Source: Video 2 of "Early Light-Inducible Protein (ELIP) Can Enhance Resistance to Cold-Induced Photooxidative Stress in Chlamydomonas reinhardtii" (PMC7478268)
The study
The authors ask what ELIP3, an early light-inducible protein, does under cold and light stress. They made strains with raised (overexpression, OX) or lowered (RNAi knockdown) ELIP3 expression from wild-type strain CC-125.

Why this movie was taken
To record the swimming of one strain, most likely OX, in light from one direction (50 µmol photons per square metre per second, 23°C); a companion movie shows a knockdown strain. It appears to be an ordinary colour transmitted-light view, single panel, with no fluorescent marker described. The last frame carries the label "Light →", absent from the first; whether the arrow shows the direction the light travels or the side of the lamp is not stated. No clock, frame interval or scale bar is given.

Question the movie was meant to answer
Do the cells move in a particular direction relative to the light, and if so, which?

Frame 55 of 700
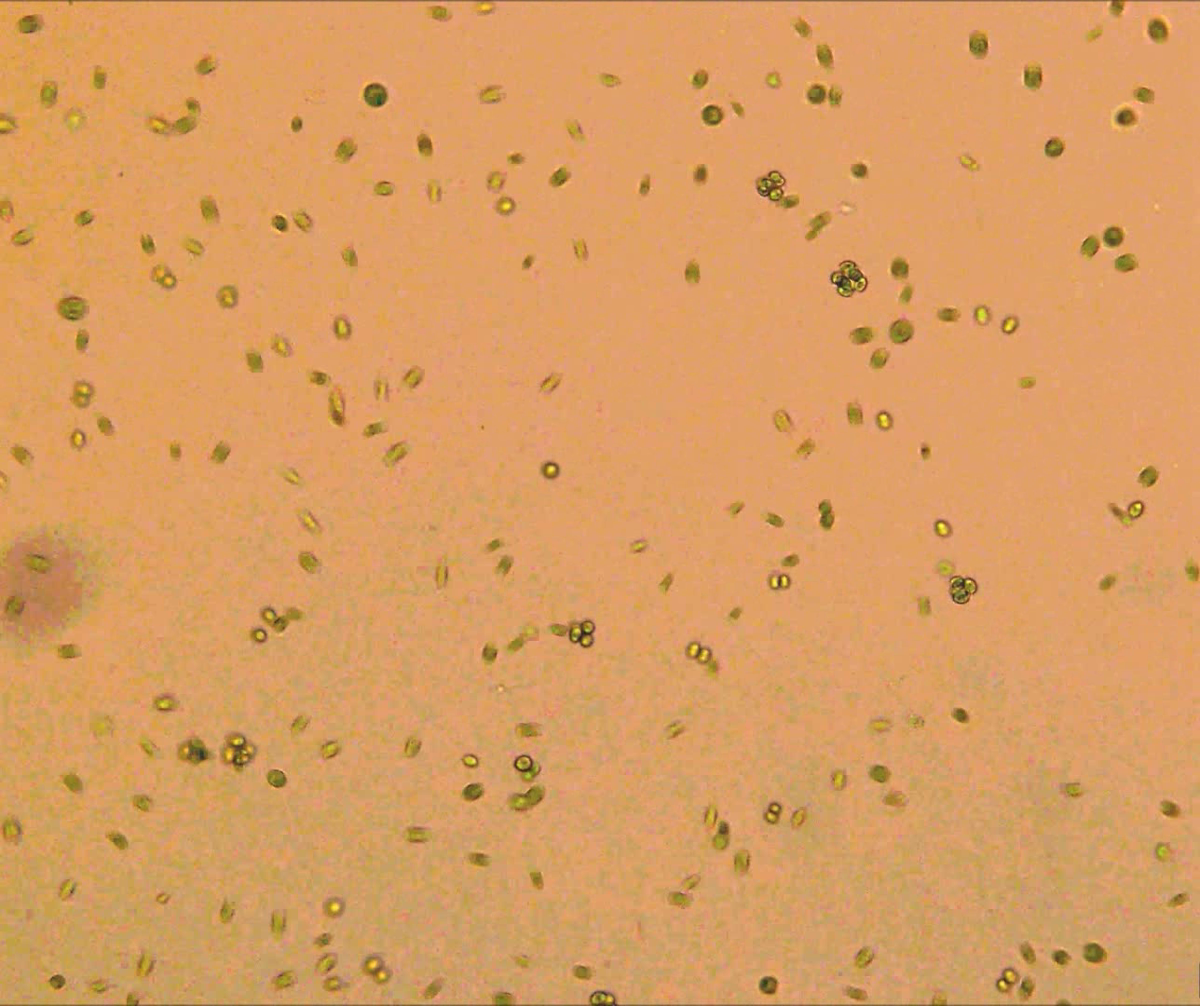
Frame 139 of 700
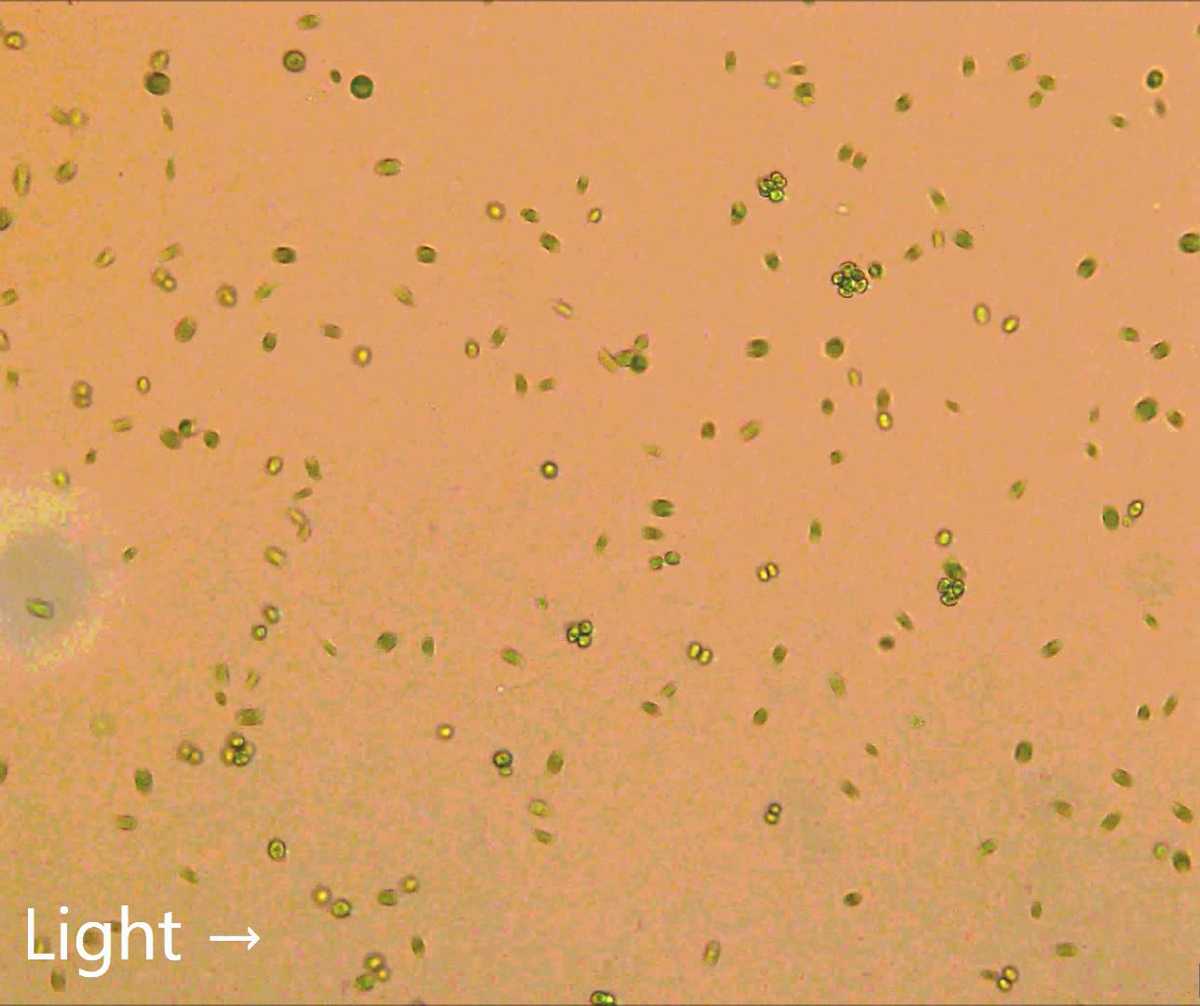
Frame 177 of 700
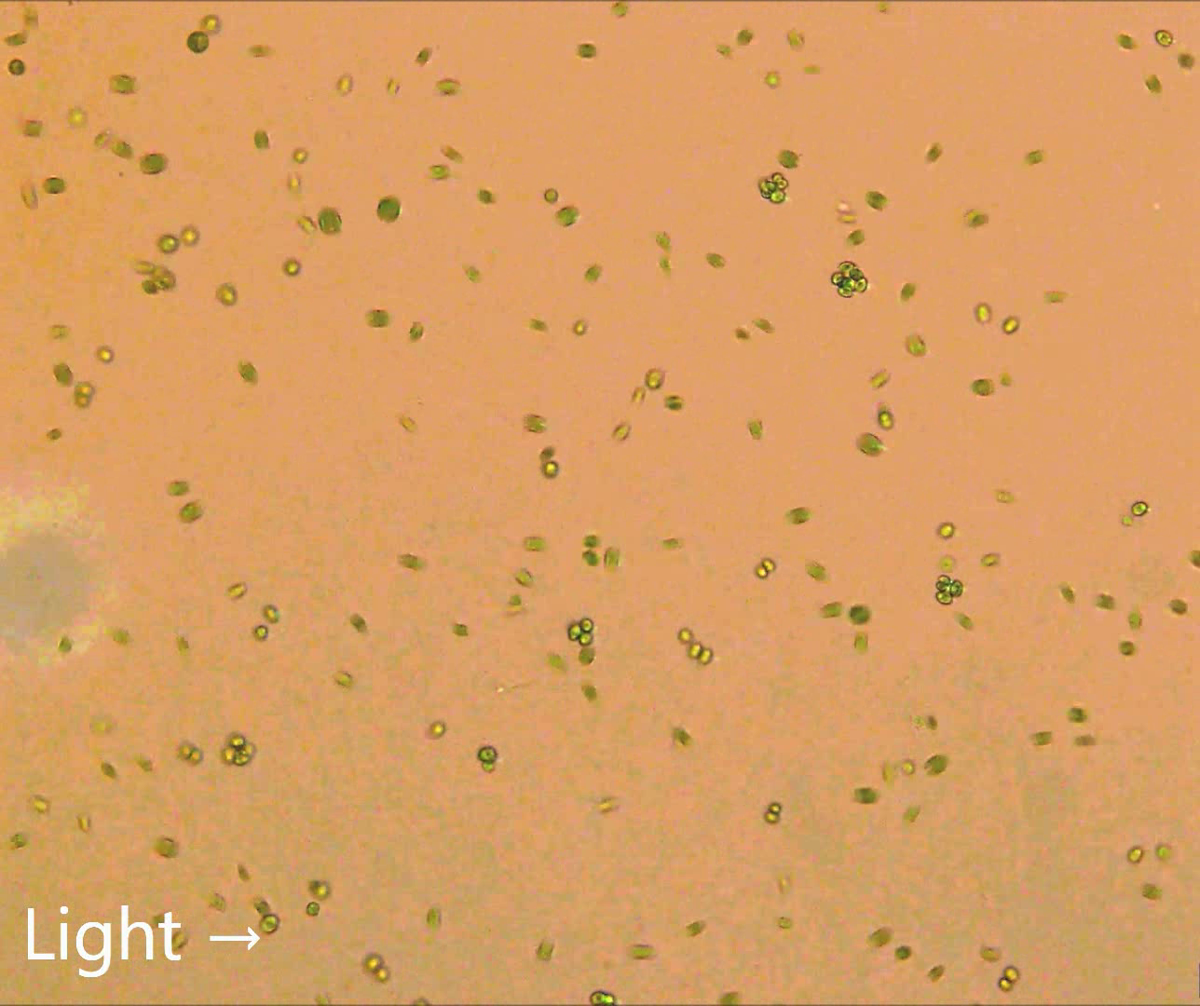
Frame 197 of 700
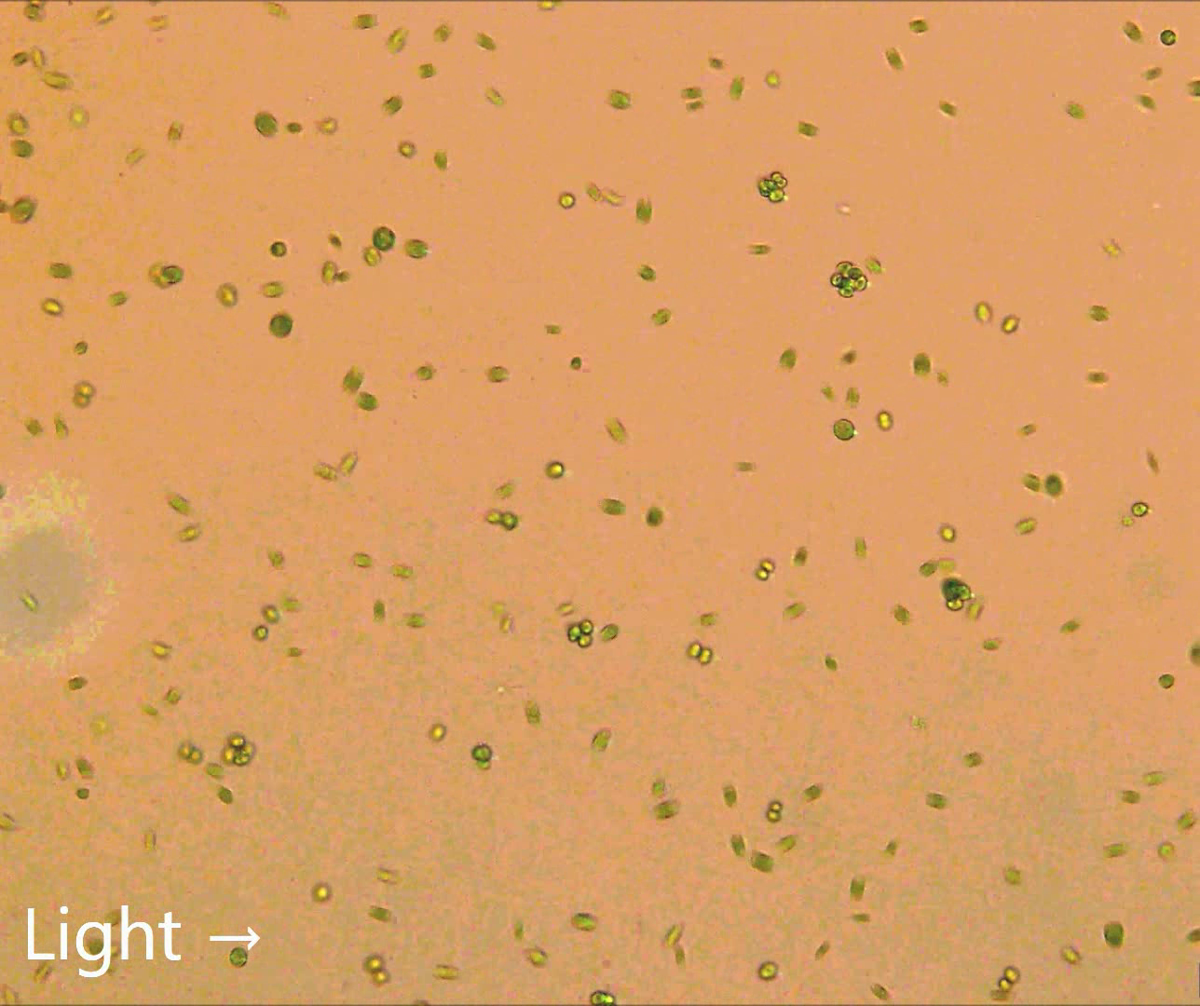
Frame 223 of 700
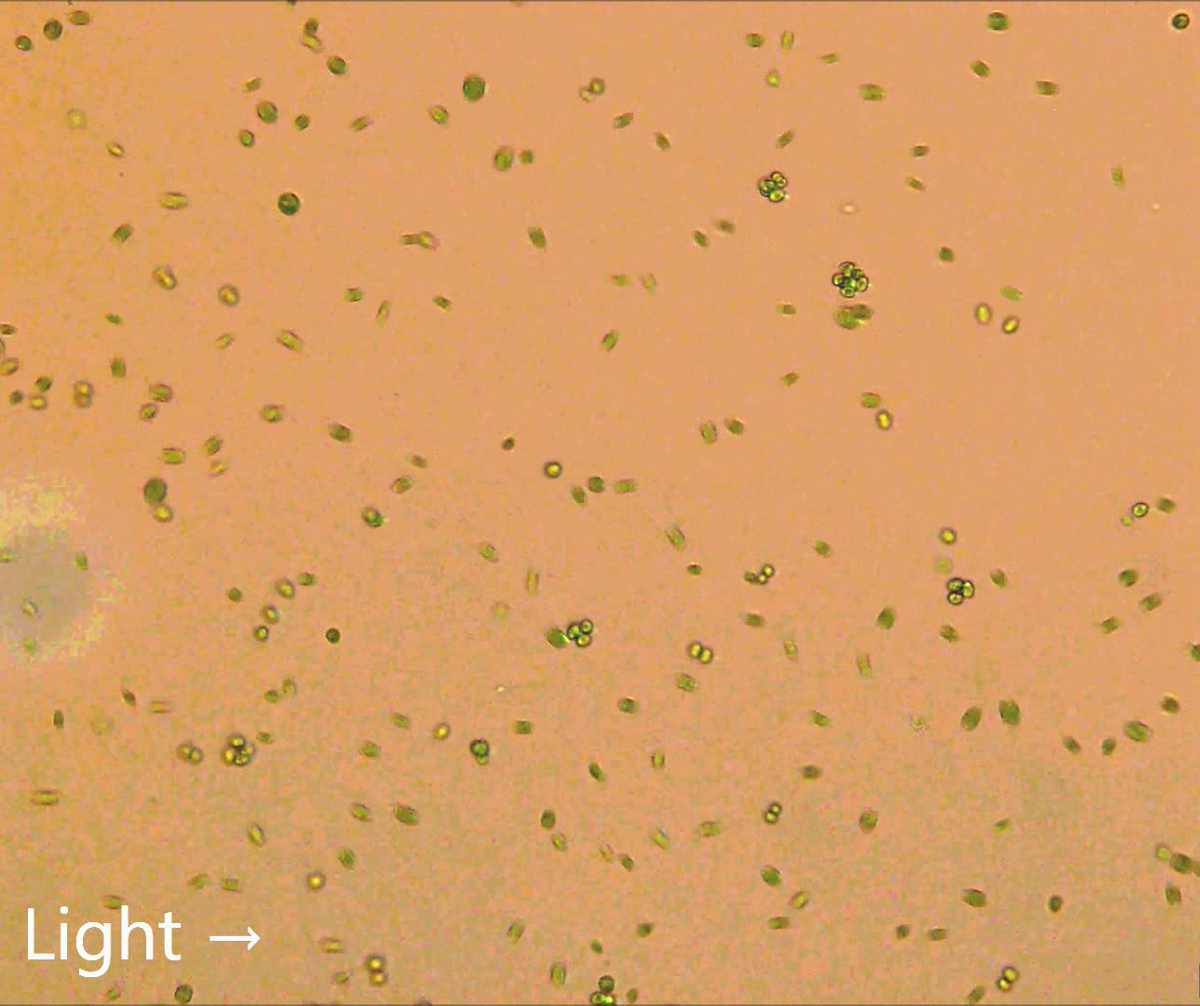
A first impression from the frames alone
Headward lean before the lamp, then reversal once it is on. Seen: in frames 55-120 followed segments ran headward about twice as often as tailward (83 against 43, 100 across the axis), but the first 55 frames showed no clear lean. By frame 177 the heading was tailward. Headward cells were no faster and settled groups stayed put, which argues against a current. Known: the sign of phototaxis in Chlamydomonas can change with light intensity and redox state. Inference: the cells may have answered weak stray light or uneven viewing light. If that weak light came from the lamp's own side, they changed sign with intensity. If it came from the opposite side, they may have kept one sign and simply followed a new source. The two readings mean different things for ELIP3.

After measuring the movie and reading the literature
Faint rightward lean, then turn towards the lamp
Before the side lamp came on, the swimming algae in this one recording leaned faintly to the right (64 cells right, 42 left), and afterwards most swam left towards the lamp; the early lean is close to what chance allows and does not show that the cells changed their response to light.

Chlamydomonas cells steer towards or away from light, and the sign can depend on intensity and redox state. The first reader saw cells of the probable ELIP3 overexpression strain lean headward before the lamp and tailward afterwards, and asked whether they had changed sign.

The limits come first. The movie cannot be repeated in the same strain, the chamber was not rotated and stray light was not measured, so no cause can be tested. The lean also shrinks when cells rather than track pieces are counted. In frames 55-120, 64 of 205 linked cells ran right and 42 left (p=0.016). In frames 1-55, 62 of 191 ran right and 40 left (p=0.11). The claim that the lean began at about frame 55 is therefore not shown. After correcting for the search over windows and axes p is 0.015. The unlinked count of 113 right to 56 left reproduces the reader's two-to-one ratio but counts some cells more than once.

What stands is a faint rightward bias in one recording. It is strongest near frame 91, with 29 cells right and 9 left of 62, when it is present in every half of the field; at frame 115 only the right half leans. Settled cells stay put and right and left swimmers are equally fast, so a current alone is unlikely. The vertical heading wanders too, by up to 0.145 against 0.23. Tests for cells actively turning into the lean found nothing, but could have missed turning this gentle.

The lamp, read from a smudge that it lights up, came on between frames 119 and 121, shortly after the label. The turn that followed is plain: at frame 171, 34 of 63 cells headed left and 4 right.

The knockdown movie, tracked the same way, has no pre-lamp lean, 33 right and 33 left of 129 cells, but it is another strain. The paper calls this strain positive and the knockdown negative. Together with their opposite final directions this implies that the lamp is on the left and the early lean was away from it. Chance, or faint attraction to uncontrolled light from the right, explains this with one unchanged sign. CC-125 cells given two beams follow the intensity-weighted direction, and other workers use dim red viewing light. A sign change would need the unusual order, away in weak light and towards in stronger; I give it 3-4%.

The Methods describe no phototaxis assay, and Figures 6-10 show no swimming. The finding says little about ELIP3.

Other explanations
1. Sign change with intensity (away from weak lamp-side light, towards 50 µmol): about 4%. For: lean is away from the lamp. Against: no ramp of lamp-side light before the step; usual order is positive in weak and negative in strong light (established knowledge); no lean in the knockdown. Untested: constant stray light.
2. Fluid flow or stage drift: about 4%. Against: settled cells drift under 0.1 px/step; right and left speeds 19.0 vs 19.1 px/step, difference CI -2.5 to 2.3 from 48 and 17 tracks, while a flow alone would need a difference of roughly 10. Shear that turns cells is not excluded.
3. Tracking or frame-timing artefact: about 4%. Every third step is longer, without direction; other settings keep the lean; the knockdown movie shows none. But the size depends on how cells are linked.
4. Chemical, oxygen or temperature gradient: about 6%. Untested.

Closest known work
Nearest, passages read: PMC7619487. CC-125 cells given two beams follow an intensity-weighted mean direction and reorient quickly when the source switches. Same: a stronger new source would override a weak one. Different: those cells were negatively phototactic and the lights known. Also read in part: PMC8309459, sign set by reactive oxygen species, dim red viewing light used to avoid phototactic accumulation; PMC5471259, positive phototaxis of CC-125 with about 30 s acclimation, citing background light switching sign from positive to negative. Source PMC7478268, read in large part: final signs only. Abstracts only: PMC7619489, PMC11588070, PMC7550780. Left as new: only a faint unreplicated pre-lamp lean in one movie.

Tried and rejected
Current alone, local eddy at 77 and 91 (at 115 the lean is one-sided), lamp creeping on, frame duplication: not supported. Steering and within-cell heading change (55-120 +0.17 [-0.05, 0.40]; 20-95 -0.04 [-0.38, 0.29]) did not show cells turning into the lean; under the lamp within-cell change is -0.58 [-1.05, -0.19], but in the knockdown before its lamp the same measure is +0.49 [-0.15, 1.19], so it is noisy. First timing run failed, rerun as a check. Re-linking and shuffling weakened my earlier p=2e-5.
Side lead, unproven: in the knockdown movie, frames 182-216 lean towards the lamp (ux -0.22 to -0.26, z -2.4 to -3.2; 8 right, 25 left of 51 cells at 195) before the final turn away. Against: pre-lamp ux in 64-frame windows is already -0.07 to -0.12, 34 tracks show no steering towards the lamp (A +0.020 [-0.060, 0.101]), within-cell change is +0.07 [-0.27, 0.46], and it was noticed after looking.

